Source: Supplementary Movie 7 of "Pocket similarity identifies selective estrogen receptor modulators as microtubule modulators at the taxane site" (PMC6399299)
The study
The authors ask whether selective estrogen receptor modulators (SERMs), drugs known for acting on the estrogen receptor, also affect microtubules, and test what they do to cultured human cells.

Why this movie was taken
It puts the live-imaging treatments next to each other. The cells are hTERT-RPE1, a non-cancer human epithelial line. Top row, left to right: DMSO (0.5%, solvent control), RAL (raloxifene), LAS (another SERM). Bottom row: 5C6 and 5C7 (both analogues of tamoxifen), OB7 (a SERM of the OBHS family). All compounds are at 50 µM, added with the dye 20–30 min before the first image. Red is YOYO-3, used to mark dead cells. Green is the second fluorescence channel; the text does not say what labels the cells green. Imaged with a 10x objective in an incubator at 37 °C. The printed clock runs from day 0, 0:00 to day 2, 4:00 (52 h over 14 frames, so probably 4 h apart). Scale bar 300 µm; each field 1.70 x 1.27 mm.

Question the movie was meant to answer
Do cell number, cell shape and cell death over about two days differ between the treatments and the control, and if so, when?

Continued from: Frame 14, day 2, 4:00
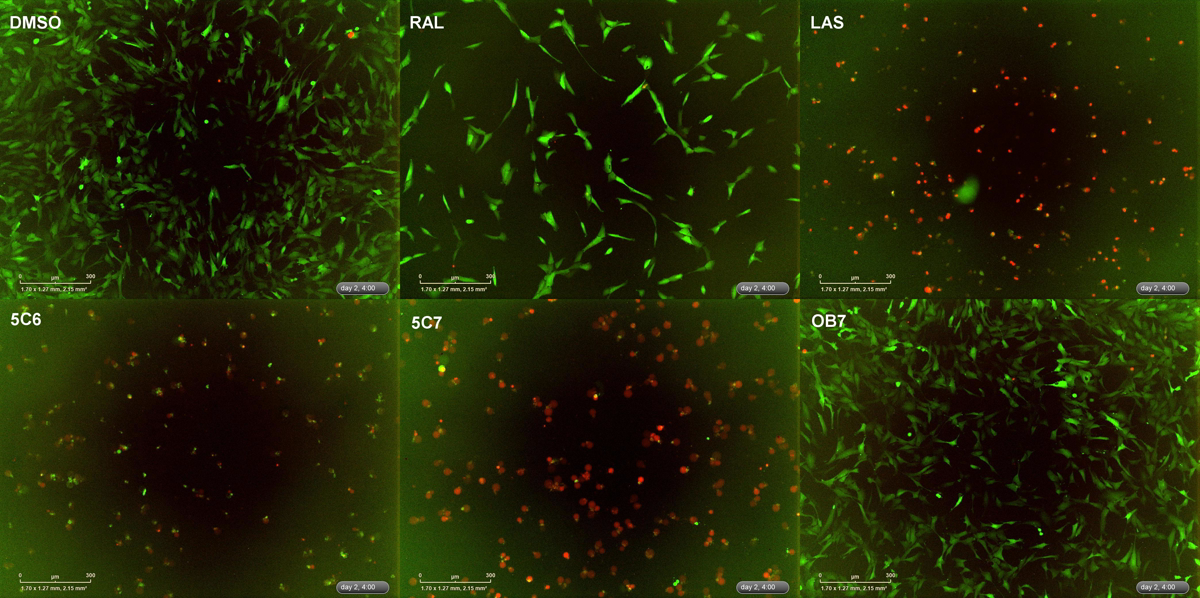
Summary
RPE1 cells use actin-based traction and adhesion to spread and crawl; microtubules support their polarity and form the spindle when they divide. YOYO-3 enters once the plasma membrane fails, so it dates late death. At 0 h, 20–30 min after drug addition, 5C6 and LAS cells were mostly round and RAL cells partly so. About four in five 5C6 cells were permeable by 4 h and essentially all by 8 h. 5C7 cells began spread, then rounded and died unevenly, mostly by 16 h, with a few lasting beyond 28 h. LAS cells respread within 4 h, but shortened and failed one by one from about 12–16 h, fastest between 20 and 24 h, leaving few intact by 32 h. Many compact cells took up dye in place, so shape loss generally preceded membrane failure. DMSO and OB7 cells crawled, aligned and filled their fields through 52 h, increasing roughly three- to fourfold, with close pairs that were probably daughters. RAL cells stayed motile and almost free of dye, lengthening late, but increased less than twofold, with no clear rise after about 28 h, probably through slowed proliferation.

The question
The movie clearly answers whether and roughly when the treatments differ. Death separates 5C6 by 4–8 h, 5C7 by 8–16 h and LAS by 16–32 h; the 20 h and 28 h frames show these stages side by side. Shape differs already at 0 h in 5C6 and LAS, and less in RAL, though without a pre-drug image. RAL is sparser than DMSO by 16–20 h and strikingly so at 44 and 52 h, with little death. OB7 broadly resembles DMSO. The movie answers only partly why numbers differ, because 4 h sampling misses mitoses and there is one field per treatment. It does not show whether microtubules are involved.

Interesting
First, RAL cells lengthen while their number stalls: separate, unjoined cells go from about 35 to 50 µm between 0 and 52 h, with a smaller gain in area, whereas DMSO cells shorten slightly as they crowd. RAL cells may keep growing while the cell cycle is blocked or slowed; low density could also give them room to spread. I am moderately confident of the shape change, less of arrest. EdU and FUCCI reporters, with density-matched controls, would test this.

Second, LAS cells respread before dying. They may adapt briefly until drug accumulation or damage overwhelms them, though early rounding could include incomplete attachment, since DMSO cells also spread further in the first 4 h. The sequence is clear, its cause uncertain. Pre-drug imaging and washout at 4, 8 and 12 h would find when death becomes inevitable.

Third, the corpses decay differently. 5C7 bodies swell from about 11 to 25 µm between 20 and 44 h, mostly by 32 h, into round discs, and their total YOYO-3 signal rises about 2.5-fold. 5C6 bodies broaden later and less, from about 12 to 17 µm, without taking up more dye, and LAS bodies stay near 12–13 µm. The analogues may kill differently; nuclear decondensation that opens more DNA to the dye would explain the 5C7 change, and the rise in total signal argues against focus alone. I am fairly sure of the difference, not its mechanism. Nuclear and membrane markers, z-stacks and death-pathway inhibitors would help.

